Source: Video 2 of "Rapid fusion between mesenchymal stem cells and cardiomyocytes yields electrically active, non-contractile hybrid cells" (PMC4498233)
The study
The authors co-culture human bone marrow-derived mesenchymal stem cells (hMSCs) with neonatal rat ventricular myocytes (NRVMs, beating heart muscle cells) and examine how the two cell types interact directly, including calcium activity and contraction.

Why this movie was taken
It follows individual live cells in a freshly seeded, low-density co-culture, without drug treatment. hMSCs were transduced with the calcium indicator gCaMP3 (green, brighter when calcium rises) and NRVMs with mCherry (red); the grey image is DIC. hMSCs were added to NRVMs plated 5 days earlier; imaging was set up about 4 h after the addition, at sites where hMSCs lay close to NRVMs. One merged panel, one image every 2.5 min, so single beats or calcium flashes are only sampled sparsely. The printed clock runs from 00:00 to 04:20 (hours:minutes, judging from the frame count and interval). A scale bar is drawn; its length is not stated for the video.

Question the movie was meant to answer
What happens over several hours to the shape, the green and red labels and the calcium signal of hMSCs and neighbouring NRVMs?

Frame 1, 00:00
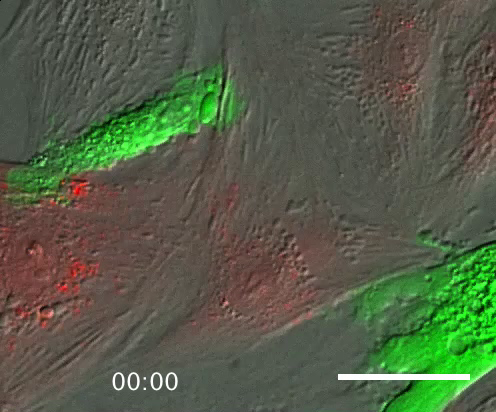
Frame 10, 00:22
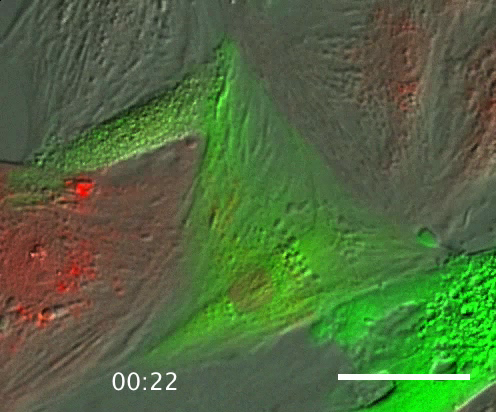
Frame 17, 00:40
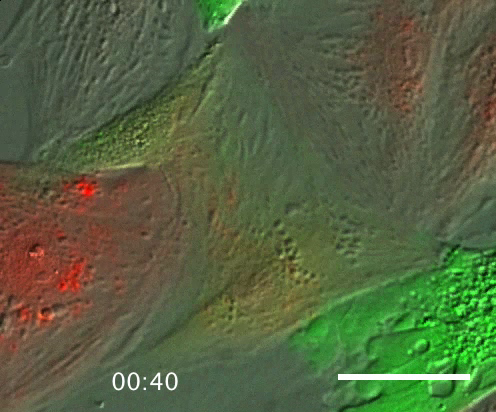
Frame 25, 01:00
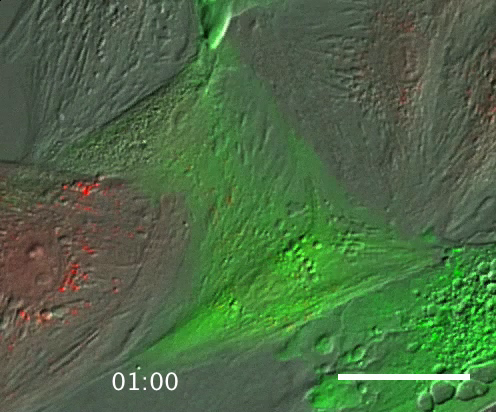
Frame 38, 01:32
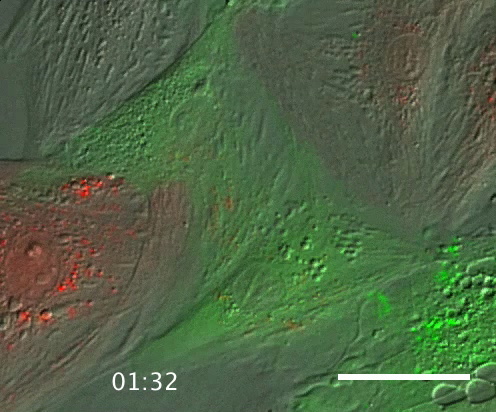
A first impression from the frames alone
Two-way exchange of soluble protein between hMSC and myocyte, starting at a contact already occupied by a blebbing hMSC tip. Seen: a large smooth bleb sits at the hMSC tip at 00:00-00:05, and faint gCaMP3 already lies just beyond the dark cell boundary, as if a thin hMSC foot is under or over the myocyte. By 00:20 the surface has smoothed. By 00:22 gCaMP3 fills the myocyte to its corners, and diffuse mCherry appears in the hMSC. Established: both proteins are too large for gap junctions. Inference: membranes fused within a few minutes, after at least about 17 minutes of contact. The bleb-rich tip and invading foot may be part of how fusion is prepared. The foot at the hMSC's other end, on the puncta-rich myocyte, overlaps without exchange, so overlap alone is not enough.

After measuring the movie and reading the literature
Stem cell and heart cell swap proteins
Within about five minutes, a blebbing human stem cell and the heart cell its tip already overlapped mixed their green and red proteins, which the paper already reports as cell fusion; in this one event the tip blebs vanished as mixing began, but nothing shows that the blebs prepared it.

The tests that would show blebs preparing fusion could not be run here, and the one comparison available goes against it: a bleb-rich contact appears in 1 of 2 fusion events. The exchange itself is seen in 2 of 2, more weakly for red in the second.

For the first 17 minutes the elongated stem cell contains no measurable mCherry (red minus blue 4-7) and the central myocyte no gCaMP3 beyond a small green foot at the stem cell's tip. At 00:20 red in the stem cell reaches 18 and at 00:22 its plateau of about 32, while green appears in the myocyte, weakly and then strongly. The stem cell's green falls. Raw myocyte red does not fall, although relative to a drifting neighbour it does. The strong green at 00:22 is partly a calcium flash, so mCherry dates the event better: labels first cross between 00:17 and 00:20. Two soluble proteins crossing together, followed by a lasting shared outline, means fusion rather than overlap or gap-junction coupling.

Entry at the tip is supported, not proved. At 00:20 green declines from the junction into the myocyte; red in the stem cell has no gradient. The foot is genuine: about 40 um2 in frame 1, about 100 um2 by frames 5-8. The overlap at the other end passed no detectable green to the left myocyte. So in this one cell, 1 of 2 overlaps fused; overlap was not sufficient.

Tip blebs occur in all 8 frames to 00:17 and are gone at 00:20, in DIC as well as green. Bleb loss coincides with fusion and cannot be ordered against it. Blebs cover the rest of this cell, and the lower-right stem cell blebs without clear red uptake during the event. In Supplementary Video 5 the contact edge looks smooth just before exchange, with blebs on margins, one of them earlier and near the myocyte. Bleb loss as a result of fusion, or ordinary spreading, explains the sequence at least as well.

The source paper reports the central result from this movie: exchange within 5 minutes, separate channels in Fig. 6B. It shows that blebbistatin blocks fusion (Fig. 7A), but that drug also stops contraction. It does not discuss blebs or the foot in passages searched. Blebbing is linked to skeletal myoblast fusion (PMC8523994), and protrusions persist before fly myoblast fusion (PMC4256407). What remains is one suggestive event of a known kind.

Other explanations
1. Overlap of cells, not exchange. For: the foot overlaps the myocyte and widefield imaging has no z-section; raw myocyte red does not fall. Against: red rises along the whole hMSC within two frames while hMSC green falls, and the two outlines later share one green signal. About 0.02.

2. Calcium rise unmasking gCaMP3 already in the myocyte. For: frame 10 is a flash. Against: mCherry, not a calcium sensor, crosses in the same interval. About 0.02.

3. Wide nanotube or partial, transient bridge. For: such links are described for MSC and myocytes. Against: near-complete mixing in about 5 min and one lasting outline for 4 h. About 0.03.

4. Fusion, but entry elsewhere along the shared border. For: mCherry has no gradient in the hMSC at frame 9. Against: green declines away from the tip. About 0.3.

5. Blebs cause or prepare fusion. For: blebs at the contact until 00:17; blebbistatin blocks fusion in the paper (Fig. 7A); bleb-linked signalling supports myoblast fusion. Against: blebs also cover the hMSC body; the blebbing lower-right hMSC gains no clear mCherry during the event (R-B 5, 4, 6 at frames 9, 10, 18; drifting to 7-10 late); Video 5's contact is smooth; blebbistatin also stops myocyte contraction and is not bleb-specific. About 0.1.

6. Bleb loss as a result of fusion or ordinary spreading. For: it coincides with the first mixed frame; body spots go later. Against: a 2.5 min interval cannot order the two. About 0.7 together.

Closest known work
Nearest: PMC4498233 (source, opened): same event, same cells, same minutes. Left over as new: only the description of the foot, the bleb loss in the first mixed frame, and the spared second overlap, each n = 1.

PMC8523994 (opened in passages): Pannexin 1 signalling drives myoblast blebbing; blocking it, or ROCK with Y-27632, reduces fusion. Same: blebbing linked to fusion. Differs: skeletal myoblasts, blebs tied to migration, no live bleb-contact event in passages read.

PMC4256407 (opened in passages): live Drosophila myoblast fusion with dynamic protrusions at the contact; actin focus about 12 min on average, some over 30 min. Differs: thin actin filopodia in vivo, against a broad foot.

PMC3572044 (opened in passages): MSC-cardiomyocyte contact modes including fusion; no bleb-at-fusion event in passages read.

PMC12854672 (abstract only): invasive protrusions in mouse myoblast fusion. PMC3369562 (abstract only): VSV-G-directed MSC-cardiomyocyte fusion.

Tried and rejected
Looked for an mCherry front along the hMSC at frame 9: none resolved. Looked for pre-fusion leak at frames 5-8: a rise just past the foot (6, 14, 13, 11) is confined to one sample beside it and the rest of the myocyte stays at background, so it reads as foot growth, though a slow local leak is not excluded. Blue-channel texture was too gradual to time bleb loss. The round-spot detector also picks up bright vesicles in Video 5 after fusion, so only pre-fusion frames and DIC were used; it did find margin spots at frames 4-5, one (361-368, 345-355) near the myocyte's right side, so Video 5 is not wholly free of nearby blebs. Video 5 R-B is driven negative by strong green at flashes, so red exchange there is weakly measured. The lower-right hMSC follows the fused cell's late flashes (correlation 0.87, slope 0.31 after frame 60): a second coupling, fusion or overlap; not pursued.

